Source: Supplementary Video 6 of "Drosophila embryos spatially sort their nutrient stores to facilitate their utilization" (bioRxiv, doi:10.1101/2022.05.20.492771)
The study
The authors image the three main nutrient stores of the early Drosophila embryo (lipid droplets, protein-containing yolk vesicles and glycogen granules) and ask where each one is as development proceeds, in wild type and in mutants. Early embryos are a syncytium; at stage 5 cells form at the surface around a central yolk cell.

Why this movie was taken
It shows a living embryo lacking Jabba, a protein found on lipid droplets (which mutant allele is not stated), for comparison with a wild-type movie at the same stated depth. The embryo was injected with BODIPY 493/503, a dye that labels lipid droplets, shown in greyscale (bright = dye). Single panel, confocal, described as 40 µm below the subcortical plane. Printed labels give the stage, from Stage 1 in the first frame to Stage 5 in the last. Scale bar 100 µm. The methods give one frame per 30 s and the legend about 2 h in total; these do not agree with the file's 442 frames (about 3.7 h at that rate), so exact timing is unsure.

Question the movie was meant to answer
How are lipid droplets arranged in an embryo without Jabba, and do their position and movement change as development proceeds?

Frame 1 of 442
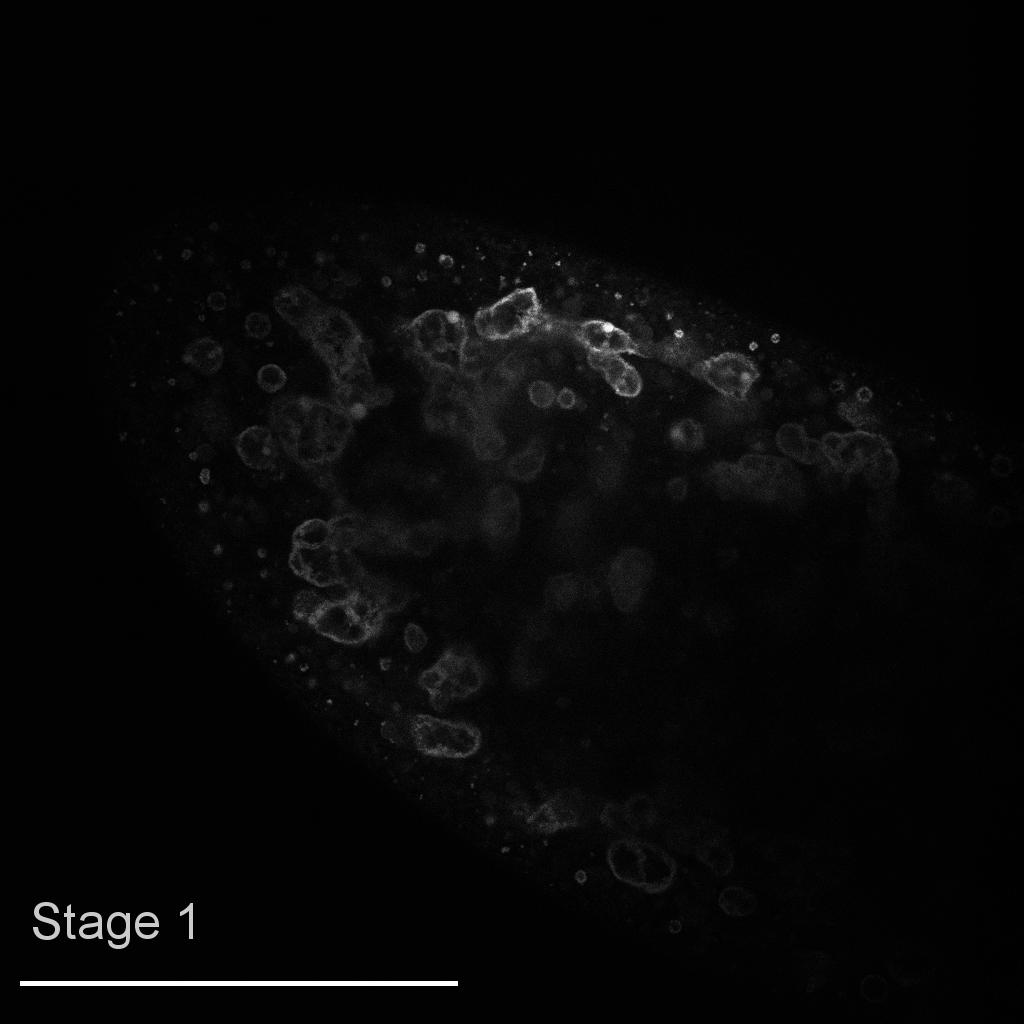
A *Drosophila* embryo at stage 1 is a single large cytoplasm, with its few nuclei still inside and its nutrients supplied by the mother: triglyceride in lipid droplets, protein in yolk vesicles and carbohydrate in glycogen granules. Wild-type droplets are known to be about half a micrometre across, dispersed through the cytoplasm, and moved along microtubules by kinesin and dynein. Jabba on the droplet surface anchors maternal histones and keeps droplets from sticking to glycogen granules. This embryo lacks Jabba, so the movie tests whether droplets can still disperse and be sorted as the syncytium divides and forms cells around the yolk.

Already the droplets are abnormally arranged. BODIPY outlines closed rings of a few micrometres and lobed bodies reaching 15 µm or more, far too large to be ordinary single droplets. Their unstained interiors suggest coats of droplets around something lipid-poor. In fixed, newly laid embryos without Jabba, co-staining shows droplets forming rings on glycogen granules [PMC10449164], so the cores are probably glycogen, although glycogen is not labelled here. Some coats join into multi-chambered masses, as if adjacent cores shared a sticky lipid layer. The largest masses lie inside the periphery, where only fine dots and small rings remain. The dim centre may reflect light lost in opaque yolk, so it cannot be called droplet-free. Because the defect is present at stage 1, it probably arose during oogenesis or around egg laying.

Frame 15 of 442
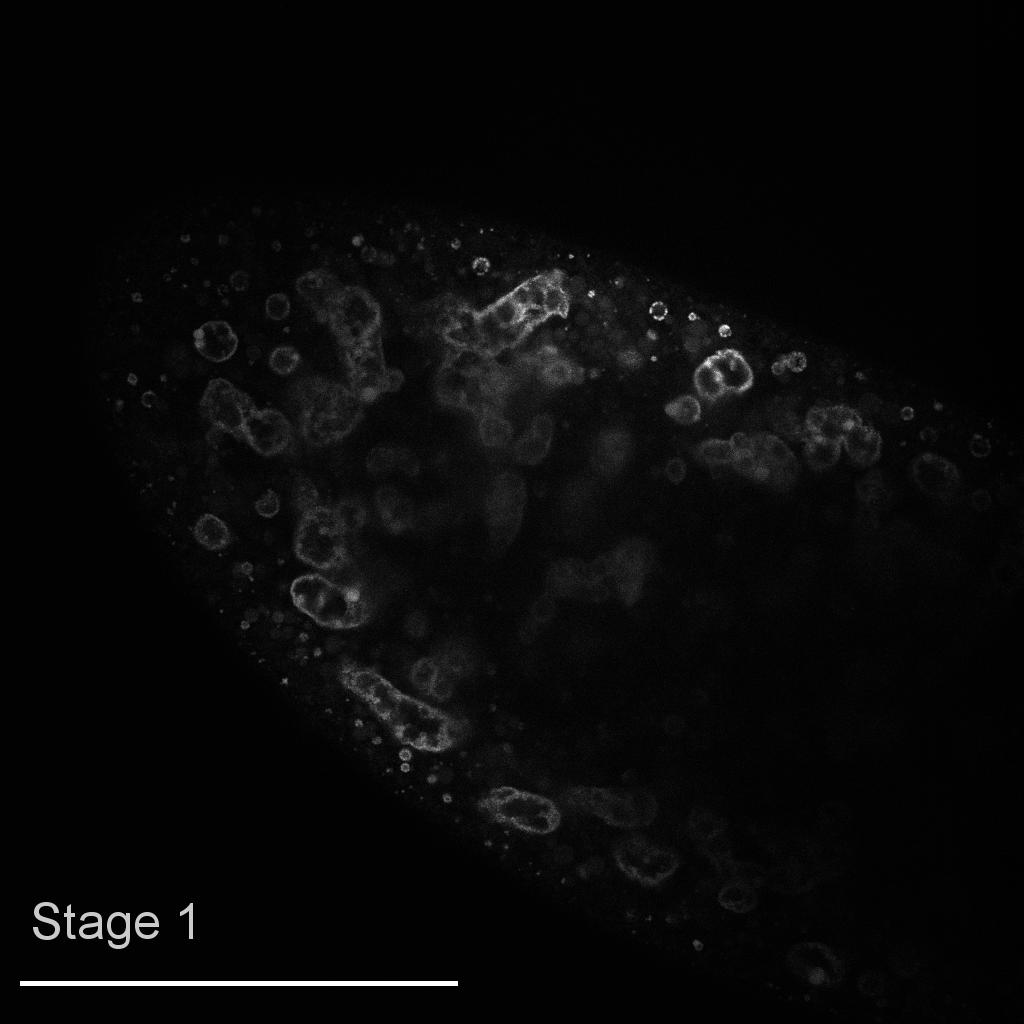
The outer cytoplasm is moving and carrying the coated bodies with it, while the deeper yolk region stays nearly still. Large masses inside the periphery shift by several micrometres and turn, mostly in the second half of the interval, but the dim central bodies hardly move. This resembles slow bulk flow of the ooplasm, perhaps driven by the cortex, rather than motors hauling single droplets. The masses travel as units, so their lipid coats appear to bind the cores together firmly.

Along one flank, two neighbouring bodies come to share a continuous outline, and then a single elongated mass, more than 25 µm long, lies there with several round unstained cores. This could be clumping, but bodies are also entering and leaving the optical section, so true joining is unproven. Some small rings near the surface now show beaded rims, supporting the idea that separate droplets coat each core. No droplets visibly disperse from the masses.

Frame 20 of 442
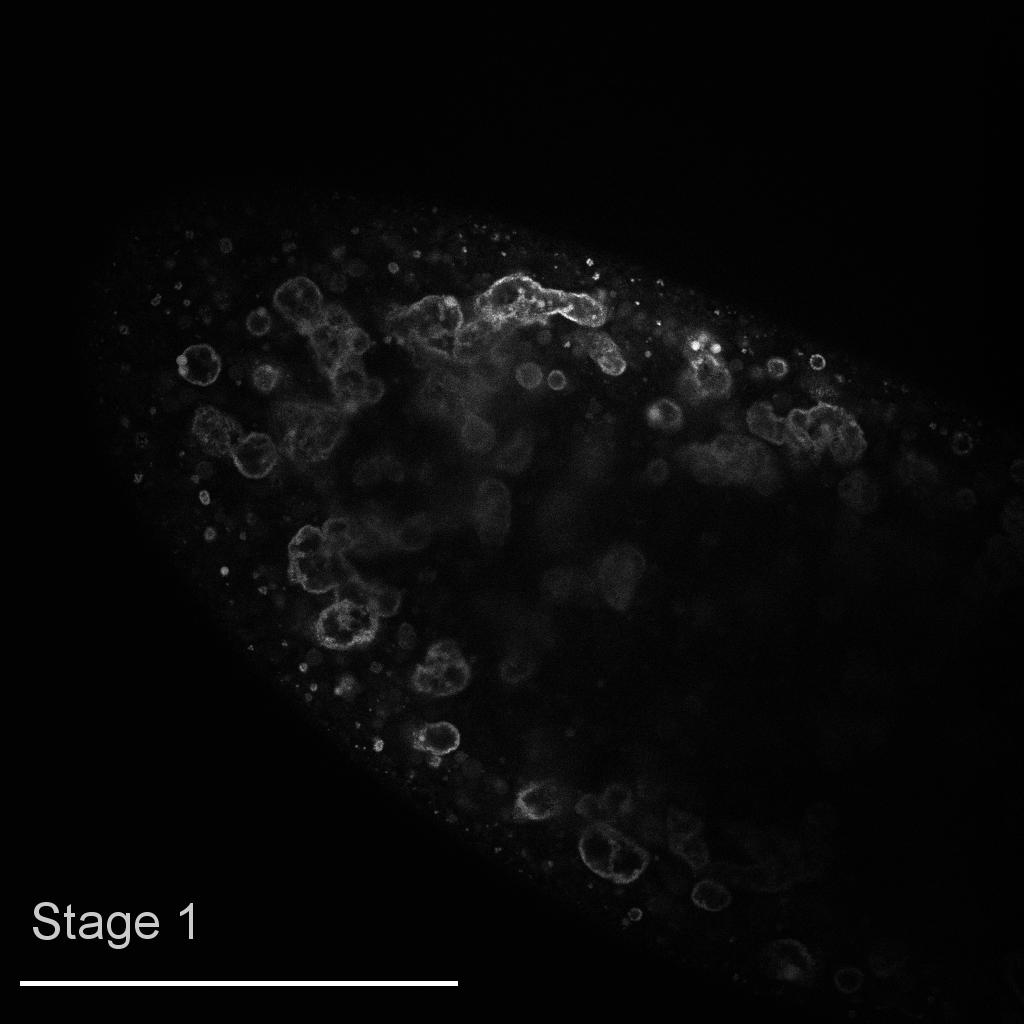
The ooplasm shifts back to its earlier level as it circulates. By the end of the interval both flanks again show nearly the arrangement seen in the opening frames, so much of the change in the last note was a reversible movement of material through the optical section, or a focus shift. The elongated flank mass gives way to the small ring that lay there before, without visible pieces separating, so it is weak evidence for clumping. On the opposite flank, the multi-chambered chain with its tail and the neighbouring oval body are also returning structures, not new ones.

In-plane flow accompanies this. Bodies along both flanks move toward the visible pole, typically by 3 to 7 µm and peaking near the end, while some near the pole and the adjoining part of one flank drift away from it, so streams converge there. Nearby bodies move together regardless of size, which fits bulk flow, perhaps cortex-driven, better than motor transport of individual droplets. The deepest visible bodies shift least, about 1 µm, perhaps because packed yolk resists flow. BODIPY coats stay on their cores, so at this stage stirring does not visibly restore a dispersed droplet population.

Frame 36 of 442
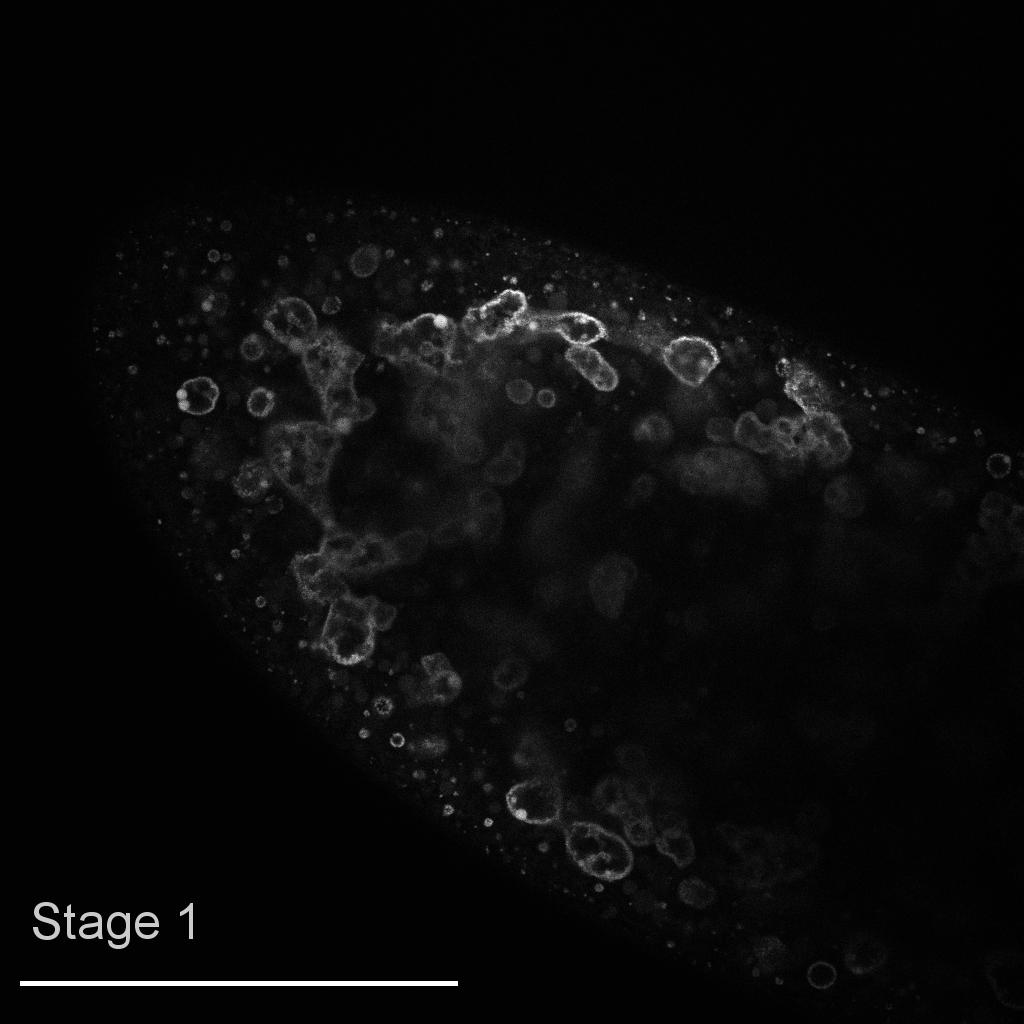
The outer ooplasm drifts slowly back after the last movement, rests, and then gathers speed toward the pole over the last four frames or so, so the flow comes in gentle pulses rather than running steadily. Coated bodies on both flanks have moved only about 1–2 µm in this new pulse, a ringed body near the pole about 4 µm along the periphery, and the deepest visible bodies less than 1 µm. These differing motions argue against simple drift of the embryo, and cortical contraction could drive such pulses.

The pulse also changes how the masses appear to connect. A broad neck between two bright lobes dims to a faint strand, while a grainy mass near the pole tapers toward the multi-chambered cluster beside it. Sticky lipid coats being stretched between cores could explain both, as could tilting through the optical section. More fine dots and small rings appear near the pole, but none is seen leaving a mass, so they do not show dispersal.

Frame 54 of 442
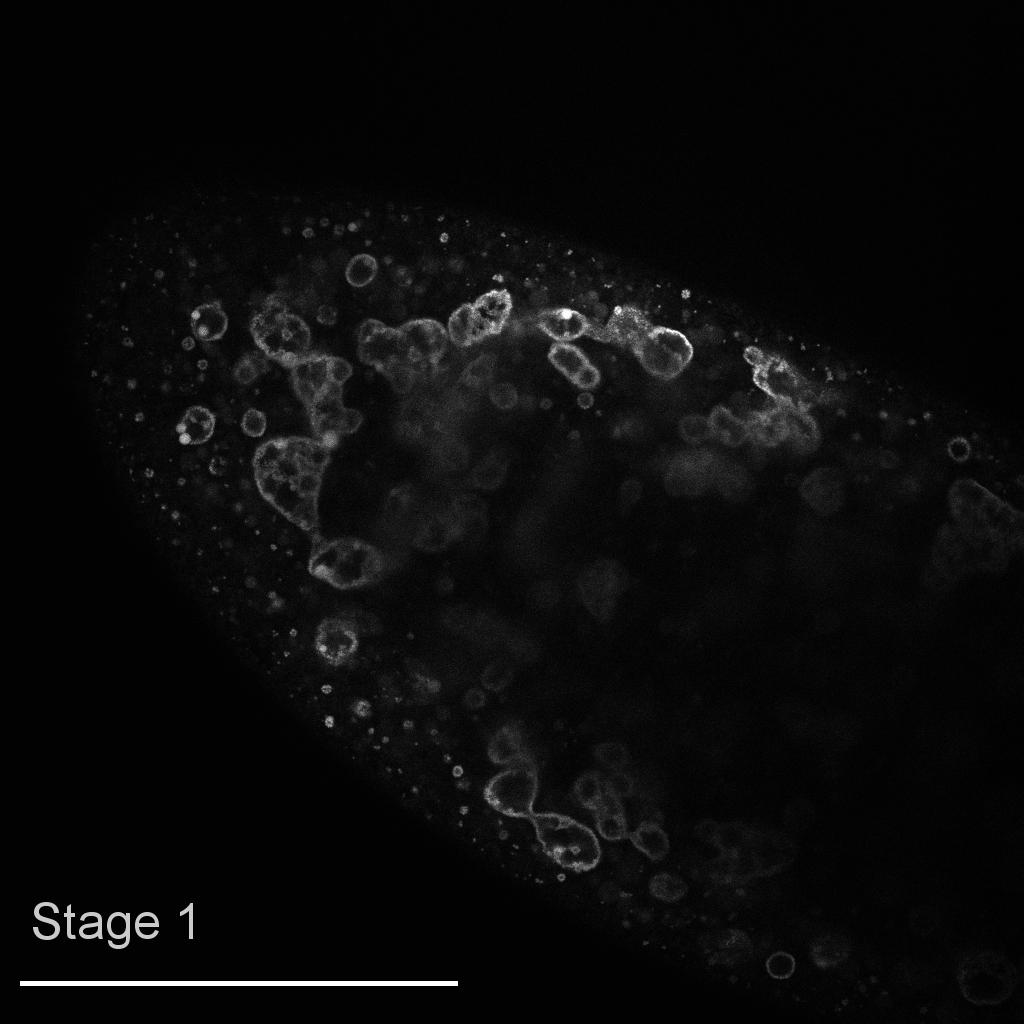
The droplet-coated masses hold together while the outer ooplasm moves around them, so the clumping looks stable over this interval. At frame 43 the large mass near the pole fades and a pair of bodies sharpens nearer the surface, all within a single frame and with little sideways movement. That is abrupt enough to suggest a focus shift or a sudden jolt in depth rather than flow. The original arrangement then returns over about eight frames, core for core, before a different section of it appears at the end. Two bodies on one flank are joined by a narrow lipid-rich neck, then look separate, then joined again. Such reversals fit a changing section better than repeated fusion and fission, so the thinning neck in my last note is weak evidence for stretched coats.

Some in-plane flow is real. Bodies along both flanks end roughly 5–8 µm closer to the pole, with much of that movement in a pulse after about frame 49, while deep ones shift only 1–2 µm. Between pulses, dots close to the surface slip slowly back. This again fits bulk flow dragging past stiffer yolk. BODIPY stays on the clustered coats, and no droplets visibly disperse.

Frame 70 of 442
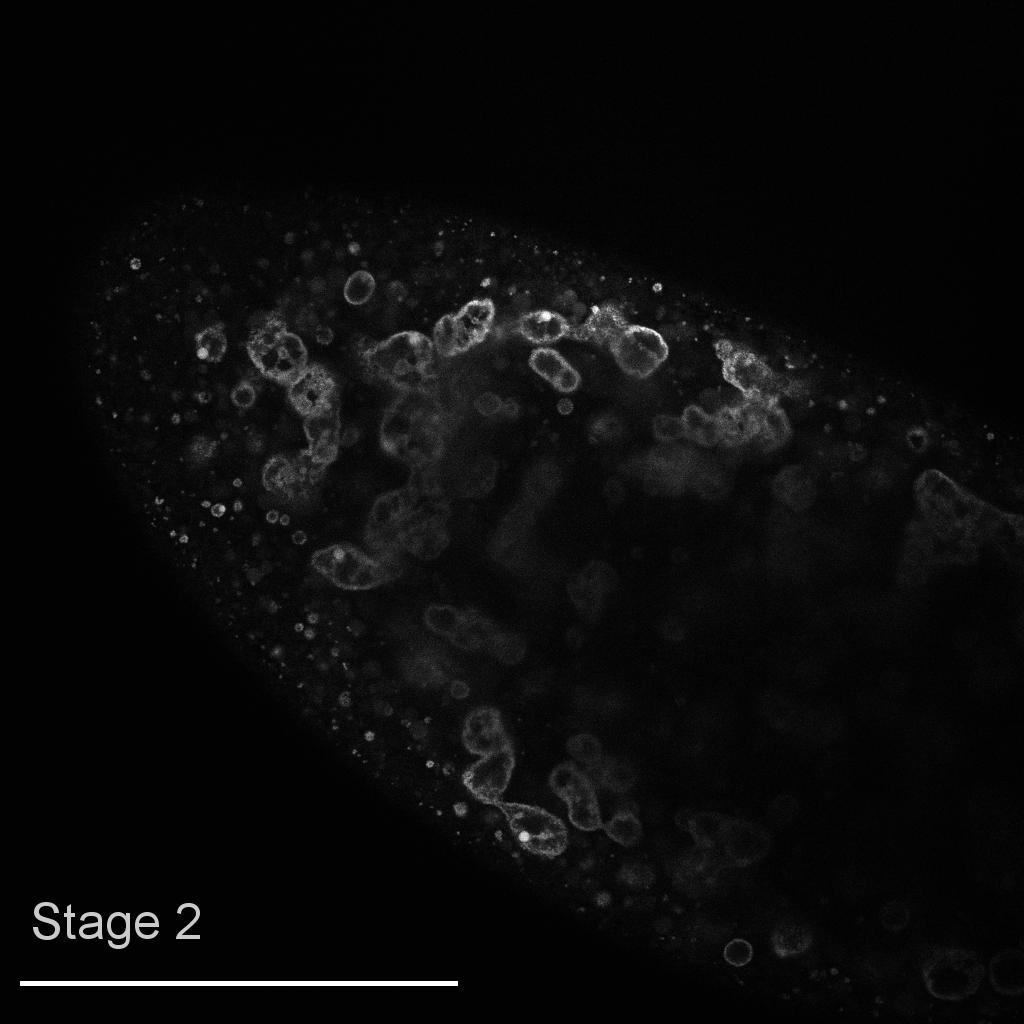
The embryo passes into stage 2, when synchronous nuclear divisions are known to continue in the interior, but its lipid stores stay clumped. For much of the interval the outer ooplasm creeps back away from the pole, by about 4 µm near the surface and less around the clumps. From about frame 65 it turns, accelerates smoothly and is near top speed at the end. Over the last three frames large coated bodies on both flanks move about 2–5 µm toward the pole, some small bodies farther out move more, and deep bodies move only about 2 µm. In wild type, cell-cycle-linked cortical contractions drive flows around this stage. A similar pulse is likely here, the slow return being a relaxation between contractions, though neither nuclei nor myosin is shown.

The large multi-chambered mass near the pole gives way to grainy patches within the last two or three frames, while other lobes sharpen deeper, so it probably tilted or left the section rather than broke up. Earlier, one small body faded, returned as a speckled disc, then became a ring with an unstained core. That sequence fits a section grazing a shell and then cutting through it, strengthening the case that many small droplets coat each core.

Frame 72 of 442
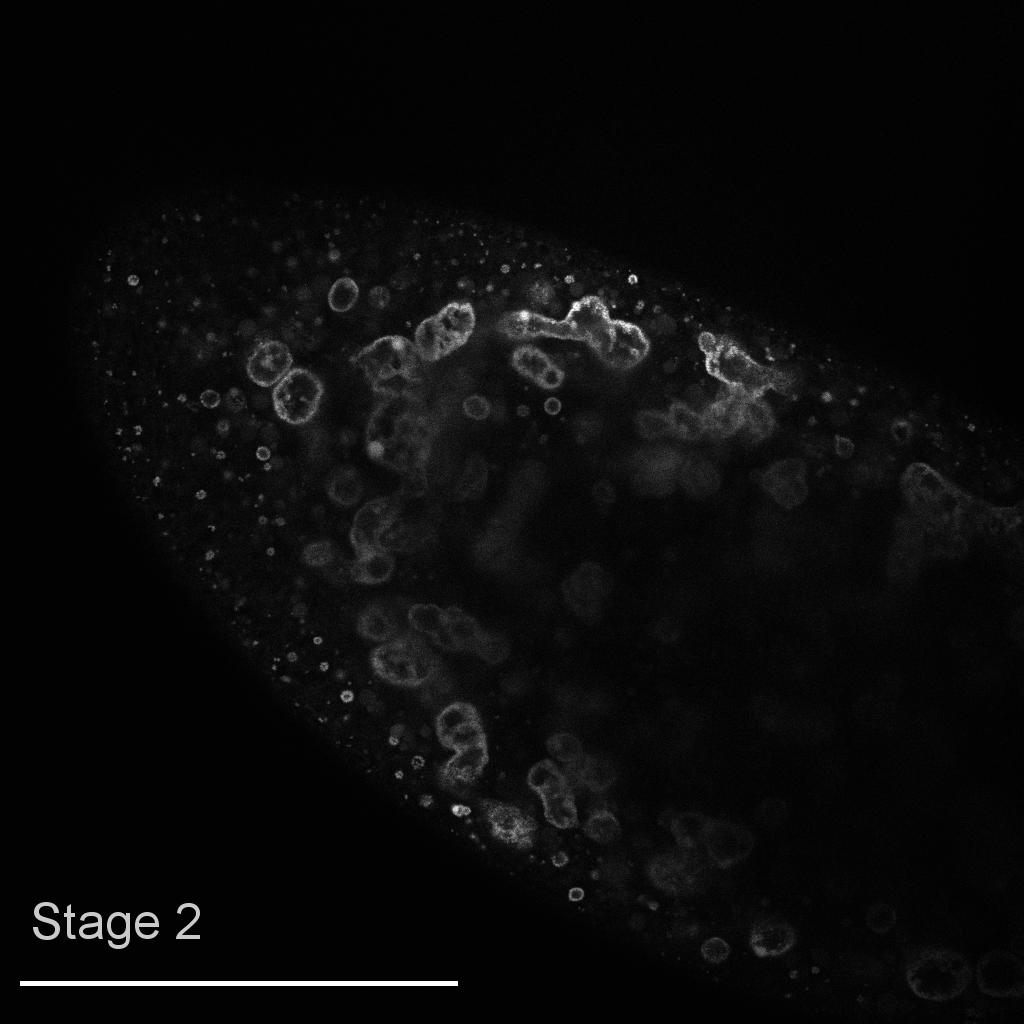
The ooplasm is still flowing, so the burst continues: bodies on both flanks travel another 2–4 µm toward the pole, split fairly evenly over the two steps, while a deep body moves about 1 µm. Motion spread over successive frames shows a sustained flow, probably driven by the cortex. Near the pole, dots and coated bodies shift by a few micrometres at most, which fits the flow slowing and turning there.

The masses also move vertically relative to the section. In the chain near the pole, the lower lobes turn grainy and fade, while one grainy lobe becomes a sharp ring around unstained cores. On one flank, a grainy bridge between two lobes resolves into a single continuous outline, so these cores probably already shared one lipid coat. On the other flank, a thin neck vanishes as its attached body becomes a grainy patch, so this is not evidence of separation.

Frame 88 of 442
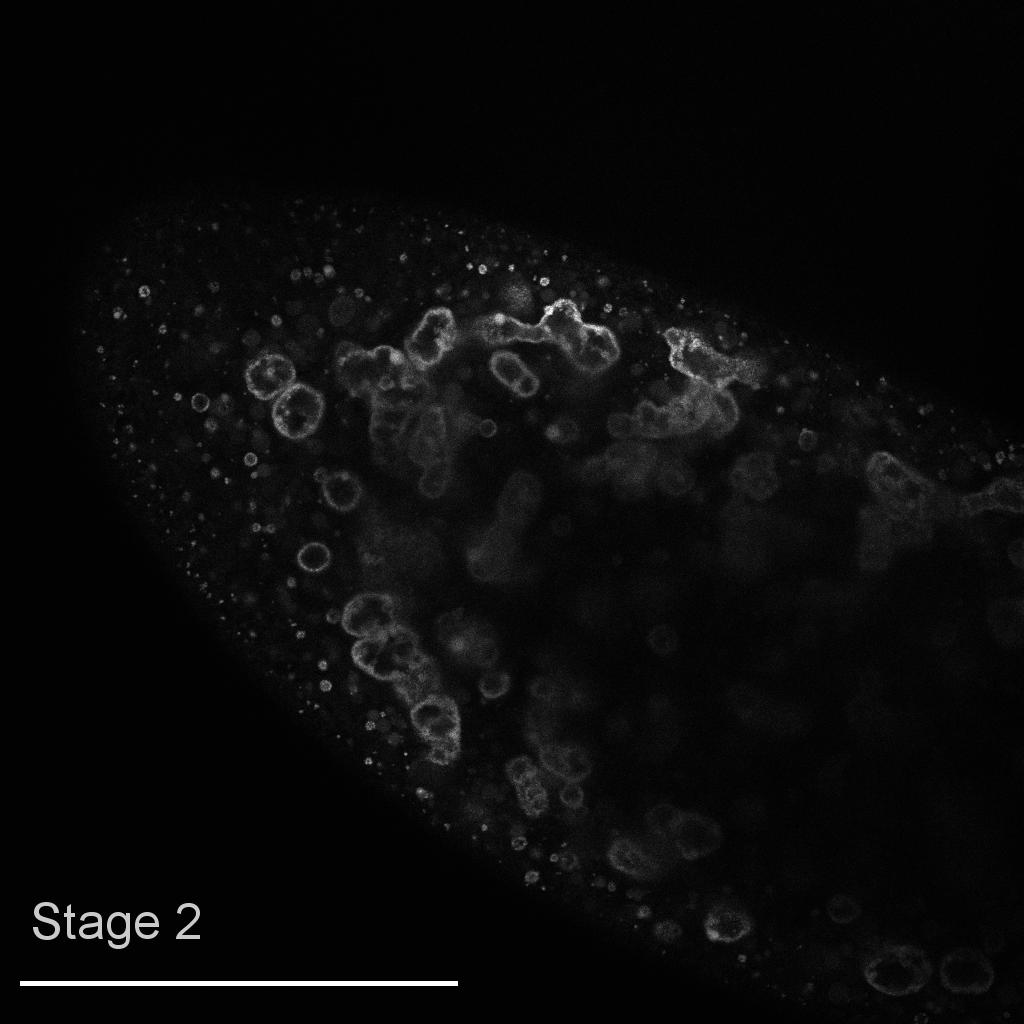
The ooplasm rests and then pulses again. After the last burst dies down, clumps on the flanks barely move until about frame 85, apart from a slow slip of 1–2 µm back from the pole and about twice that among the dots nearest the surface. By frame 88, flank bodies have moved roughly 4–6 µm back toward the pole, while near-pole bodies move only about 1–3 µm. Pulses have now recurred about every 17–18 frames, peaking near frames 19, 37, 54 and 71. At 30 s per frame that is about 9 minutes, close to known early nuclear cycles, so cell-cycle-timed cortical contraction looks more likely, though nuclei are unlabelled and timing is uncertain. The slip between pulses suggests that the cytoplasm or cortex relaxes each time.

During the pause, a two-cored body fades and returns while a speckled shell nearer the surface sharpens and then dims. The ooplasm therefore shifted vertically and came back, or focus did. The lobed mass between them keeps its neck throughout. On the opposite flank, bodies that looked separate become a chain joined by grainy lipid as the section shifts, and it survives the pulse. Prior linkage out of section is likelier than new fusion. Flow still disperses no droplets visibly.

